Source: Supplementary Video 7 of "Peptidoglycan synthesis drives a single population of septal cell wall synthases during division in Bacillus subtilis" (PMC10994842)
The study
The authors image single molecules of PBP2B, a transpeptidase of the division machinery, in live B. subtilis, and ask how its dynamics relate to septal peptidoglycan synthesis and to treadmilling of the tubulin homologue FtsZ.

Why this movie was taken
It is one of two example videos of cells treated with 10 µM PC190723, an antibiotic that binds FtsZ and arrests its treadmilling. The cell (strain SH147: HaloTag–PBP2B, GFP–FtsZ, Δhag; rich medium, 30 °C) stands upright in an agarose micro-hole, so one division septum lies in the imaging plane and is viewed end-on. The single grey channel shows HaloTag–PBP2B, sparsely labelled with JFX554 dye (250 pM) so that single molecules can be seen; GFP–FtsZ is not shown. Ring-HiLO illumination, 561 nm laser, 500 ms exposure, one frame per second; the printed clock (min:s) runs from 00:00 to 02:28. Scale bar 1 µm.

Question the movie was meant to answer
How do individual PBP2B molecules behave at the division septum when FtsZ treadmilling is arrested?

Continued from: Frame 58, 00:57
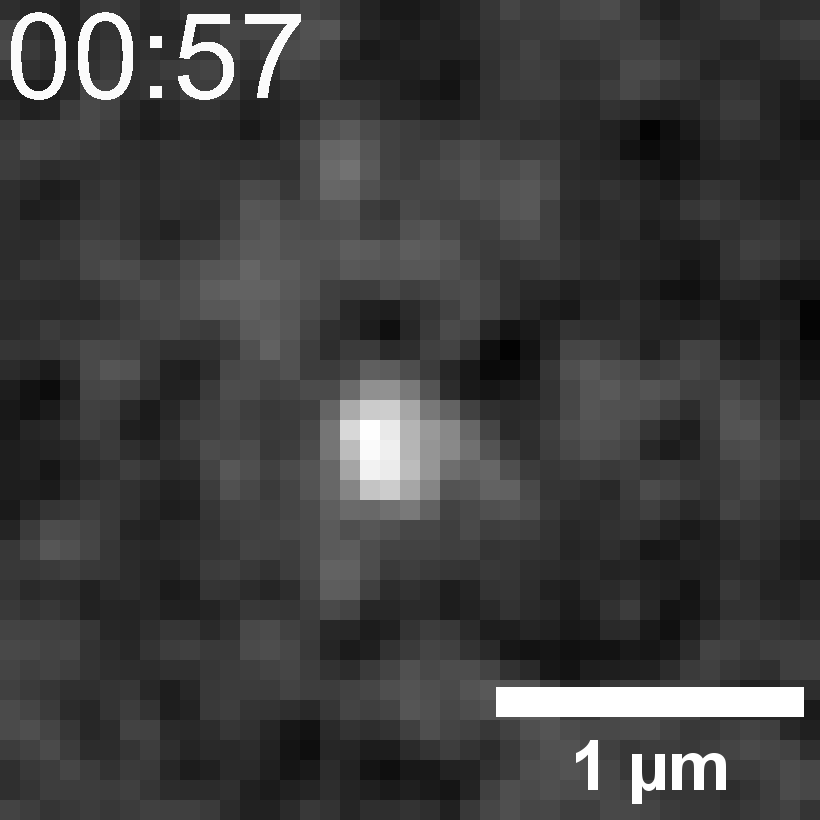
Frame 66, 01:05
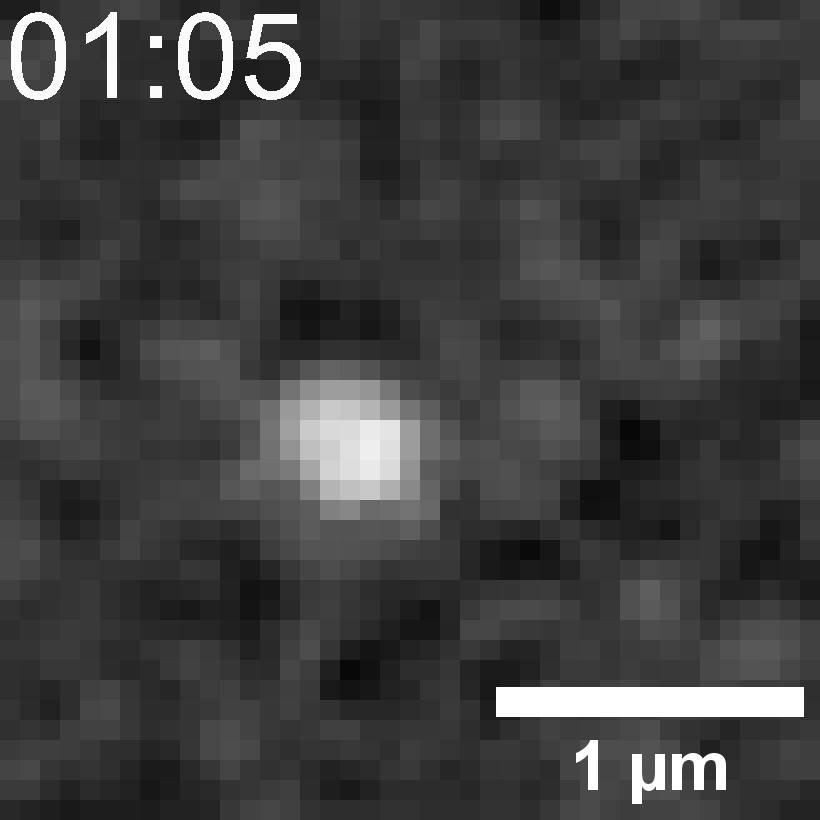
The surviving PBP2B molecule leaves its pause and advances again along the division plane. It gains about 80 nm in these 8 s, near 10 nm/s, onward in the same overall direction as before its stop. Progress is uneven, with one step back at about 61 s, and the signal is irregular from 58 to 62 s, so single positions are uncertain. The centre lies clearly ahead of its 46–57 s position for several seconds running by 65 s, so this is more than a broadened spot. Movement at 20 nm/s would have carried it about 160 nm, so that pace is unlikely.

Run, stop and run again by one bound molecule is what a synthase complex would do if it kept its place on the wall while waiting for substrate or clearing an obstacle. Small cell drift cannot be excluded without a reference. The dimmer, broader signal could reflect slight motion during the exposure or focus, and does not show a second PBP2B arriving. Attachment lasting past a minute, if this is one molecule, strengthens the case for stable retention with treadmilling arrested.

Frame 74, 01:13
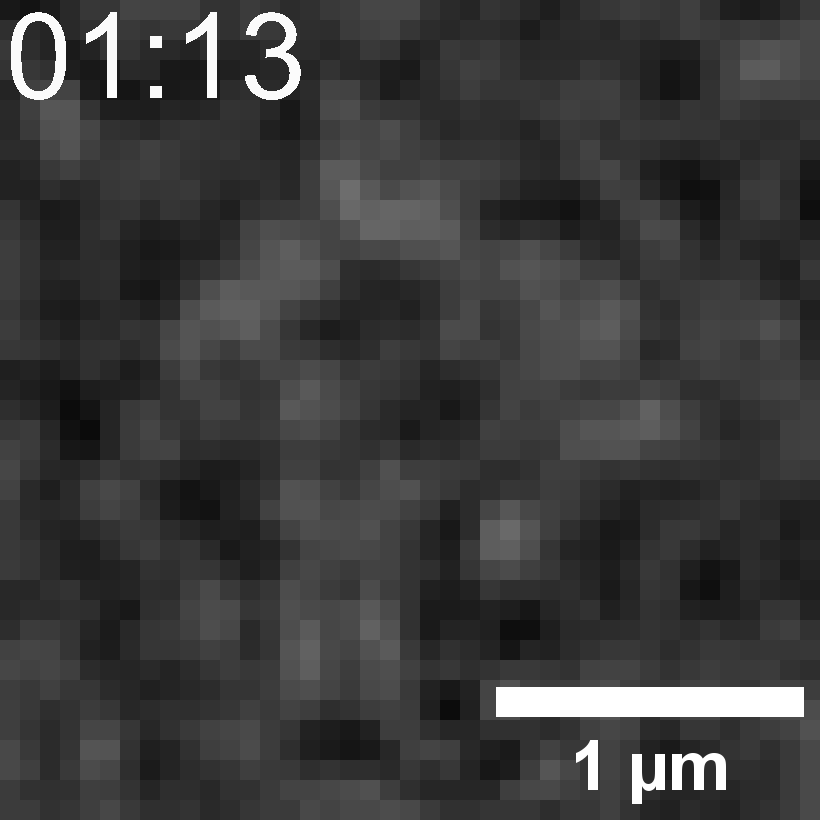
The PBP2B molecule slows again, gaining only about 20–30 nm from 65 to 72 s, and then its signal ends. Steady travel at 10 nm/s would have added about 70 nm, so the renewed advance did not continue at that pace. Counting its runs and pauses, the molecule has covered roughly 0.55 µm in 72 s along a curved path, about 8 nm/s overall, as slow travel part of the way around a ring would give.

The molecule is bright through 71 s, drops to roughly half its brightness in the same place at 72 s, and is gone at 73 s. A single dye bleaching, probably partway through the 72 s exposure, explains this best; the lost neighbour also went from full signal to none through a single intermediate frame. Release into the membrane or a dark state remains possible. A faint patch about 0.6 µm away is near background level, and does not show that the molecule jumped there.

If this was one molecule, it was retained for at least 72 s with treadmilling arrested, a lower limit on its binding time.

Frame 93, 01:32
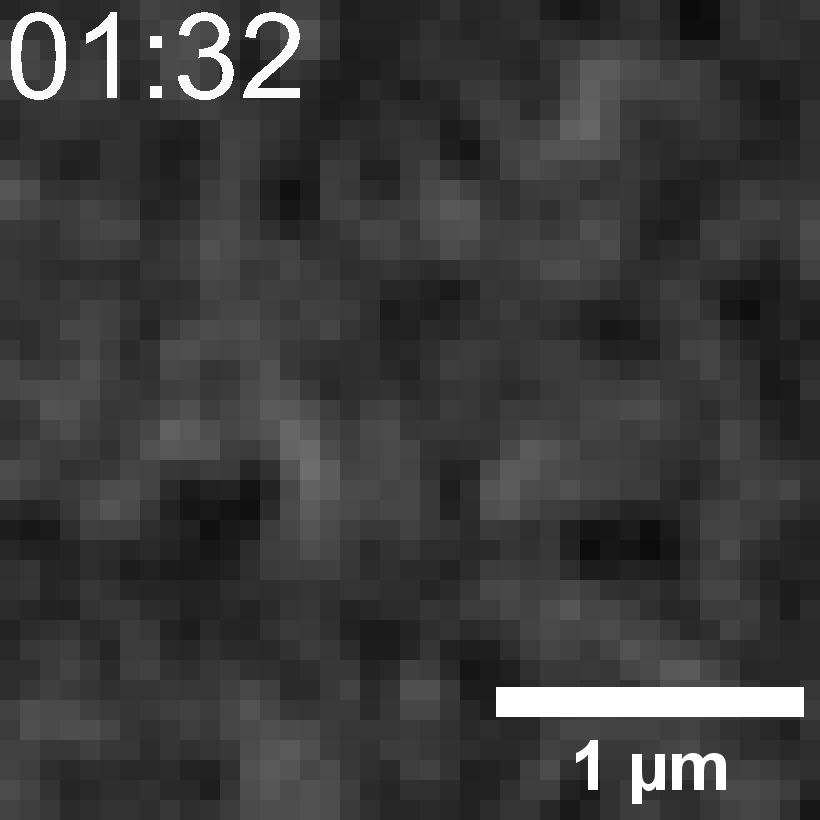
No labelled PBP2B molecule becomes stably bound at the division plane over these 19 s. The synthase lost at 73 s does not return to its place, so a blink of a few seconds now looks less likely, leaving bleaching, still the simplest reading of its abrupt loss, or release.

For the first few seconds a faint, broad haze lingers around the division site. From 74 to 76 s its strongest part lies on the side away from the lost molecule and shifts by a tenth to a few tenths of a micrometre each second, and at 76 and 78 s a weak glow is spread around the ring. A PBP2B molecule diffusing in the membrane and blurring during the exposure would look like this, so release of the lost molecule is a real possibility; another labelled molecule passing through, out-of-focus light or noise could also produce it. It is gone by 79 s, and later patches barely exceed background.

The septum is not necessarily empty: most PBP2B carries no dye. With labelling this sparse, the lack of new bound molecules says little about PBP2B recruitment under treadmilling arrest.

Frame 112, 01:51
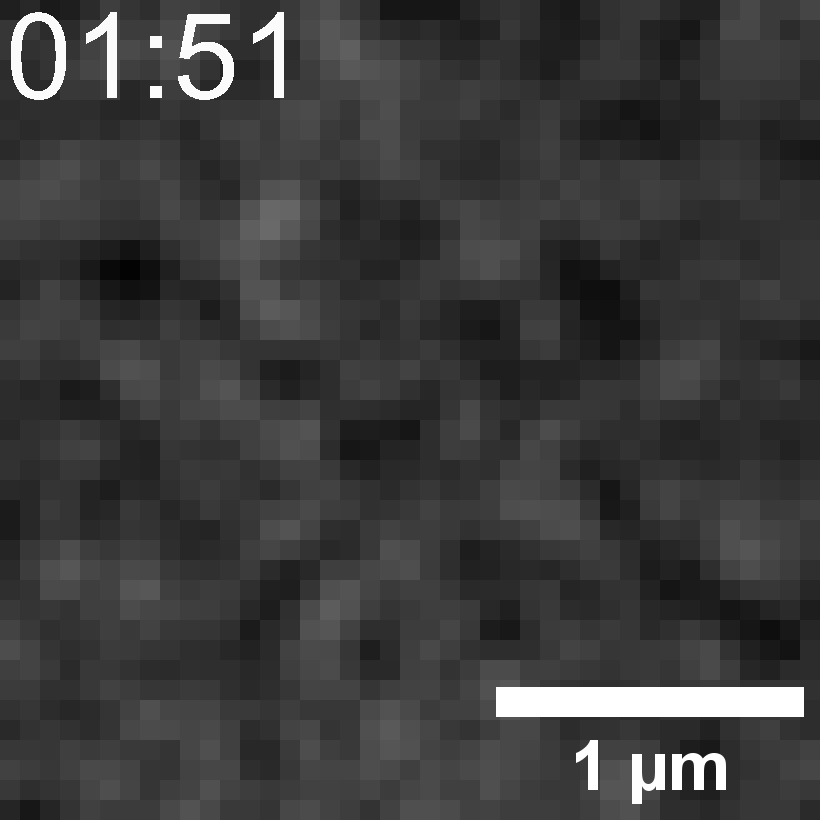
No labelled PBP2B molecule becomes stably bound at the division plane over these 19 s. The weak patches change place from one moment to the next, and even the clearer ones, such as at 105 and 111 s, barely rise above background and do not persist, so they are not evidence of a synthase arriving.

The synthase lost at 73 s has now been missing for 38 s. That makes a dark state still less likely, but does not separate bleaching from release into the membrane, where a fast-diffusing molecule would be smeared into the background during the 500 ms exposure.

The silence concerns the dye, not the septum: unlabelled PBP2B may still be bound and even working there. This interval therefore adds nothing about motion under treadmilling arrest. The evidence remains the two earlier molecules: one that stayed near one place for 30 s, and one that advanced slowly along a curve, with pauses, for over a minute.

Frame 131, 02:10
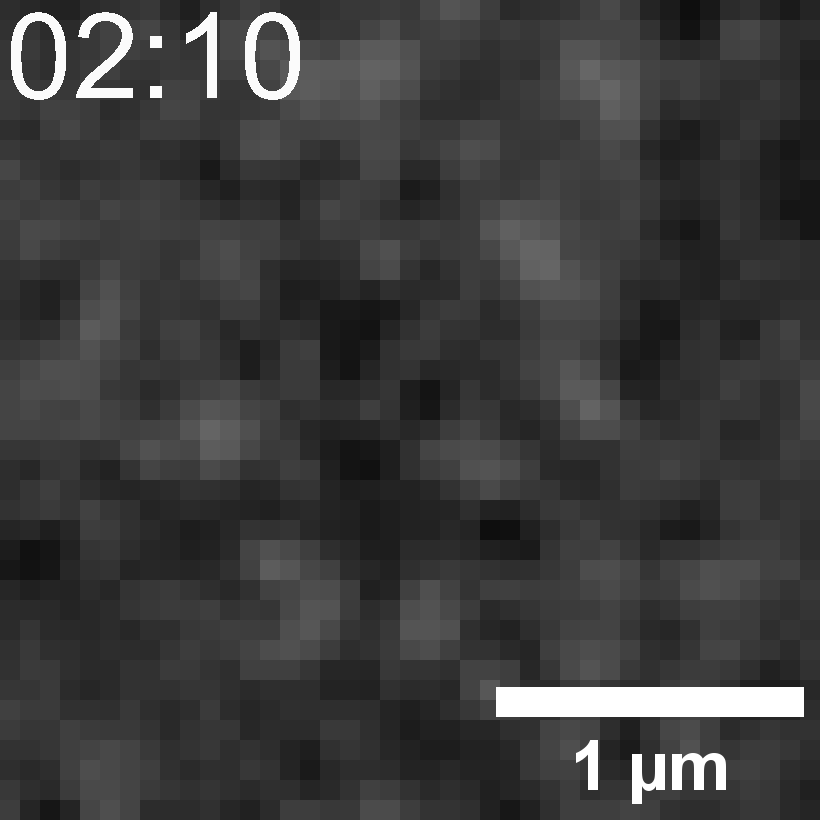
No labelled PBP2B molecule becomes stably bound at the division plane over these 19 s, so the system shows no visible change. Diffuse patches come and go, somewhat broader at 120 and 124 s, but none is as bright or compact as the earlier bound molecules, and none holds its place for more than a second or two. Any single patch could be noise. Taken together over many seconds, however, the faint light is concentrated in a ring about 0.9 µm across around the division site, so part of it probably comes from the cell, for instance labelled PBP2B diffusing through the membrane and blurring during the 500 ms exposure, or out-of-focus fluorescence.

The synthase lost at 73 s has now been missing for 57 s, which fits permanent bleaching or release better than a dark state. With so few molecules carrying dye, a long wait for another labelled one to bind is unsurprising, and it does not show that arresting treadmilling blocks PBP2B recruitment. Unlabelled synthases may still occupy the septum, moving or still, unseen here.

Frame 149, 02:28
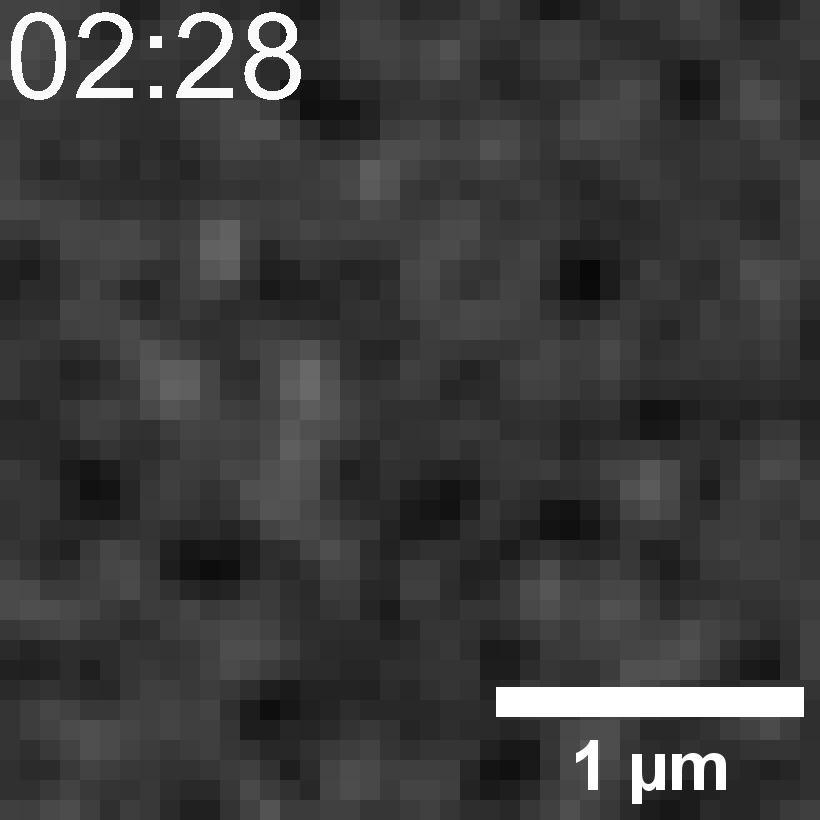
No labelled PBP2B molecule becomes clearly bound at the division plane over these last 18 s. The faint elongated patch at 148 s barely exceeds background. A similarly weak patch lies about 0.1 µm away 3 s earlier, but the two are too dim to link as one molecule, and the movie ends before persistence can be tested. The synthase lost at 73 s has been missing for 75 s, so bleaching or release remains likely.

The septum thus ends the recording without visible labelled synthases, which reflects sparse labelling and the life of the dyes rather than an empty or inactive division site. Unlabelled PBP2B may still be building wall there. Nothing in this last stretch changes the reading of the two molecules that could be followed: under PC190723, one stayed near its place until its signal ended, and the other remained bound for over a minute while advancing slowly and in stages. Whether wall synthesis drove that advance needs many more molecules and a test with synthesis blocked.

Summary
PBP2B crosslinks septal peptidoglycan, working mainly with FtsW. PC190723 freezes FtsZ turnover, so continued PBP2B travel would point to another motor, most likely synthesis.

Two labelled molecules started about 0.64 µm apart at the division plane. One stayed near its place, with no net movement in the first 15 s and a slow shift of about 70–80 nm by 30 s, when its signal was lost. The other moved at about 13 nm/s for 25 s, gaining some 0.3–0.35 µm. It then paused for about 5 s or more and crept onward by 40 s. It stepped about 50–60 nm by 46 s, stopped for 11 s, advanced about 80 nm by 65 s and slowed again. In all it covered roughly 0.55 µm in 72 s, about 8 nm/s, along a curve. It was gone at 73 s after a half-bright frame, probably from bleaching; a faint, shifting haze over the next 5 s leaves release possible. No labelled molecule then bound stably through 148 s, which says nothing about unlabelled PBP2B.

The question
Partly. With treadmilling arrested, PBP2B can stay bound for over a minute, and one molecule still moved slowly and directionally along the septum. In the first 15 s its partner did not move, so drift cannot explain that stretch. Between 15 and 30 s both shifted the same way by up to about 80 nm, possibly drift, but the pair's spacing still fell by about 0.2 µm overall. After 32 s there is no reference, so the slower 5 nm/s advance is less secure. The motion indicates that treadmilling is not strictly needed. Its pace is below the 27–28 nm/s median for FtsZ in condensed B. subtilis rings (PMC8079713) and close to the 9 nm/s of synthesis-coupled synthases in E. coli (PMC9525312). In S. aureus, PC190723 likewise leaves FtsW speed unchanged (PMC10994846). Synthesis is the likely driver, but this movie tests neither synthesis nor the drug's effect on FtsZ. Two molecules cannot give a typical speed or mobile fraction.

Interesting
1. The mover's whole path fits an arc of roughly 0.36–0.39 µm radius to within 20 nm, about twice as well as a straight line, and its neighbour lies near the same circle. It covered close to a quarter turn, toward its neighbour's side. Confidence is moderate to high for the first 30 s; later the path is nearly straight at this precision. A labelled ring and fixed beads for drift would test it.

2. The same molecule apparently ran, paused for about 11 s and ran again without leaving. It could have lost substrate, finished a strand or met an obstacle. Confidence is moderate, because the pauses are few and the later part lacks a reference. Many tracks with changepoint analysis, under altered lipid II supply or a PBP2B-blocking β-lactam, would test this.

3. Nearly still and moving PBP2B coexisted at one septum. The mover's own pauses suggest two states of one population, but separate pools remain possible. Confidence is low with two molecules. Longer-lived dyes and tracks that capture switching would distinguish these, while frame-interval variation would separate bleaching from release.

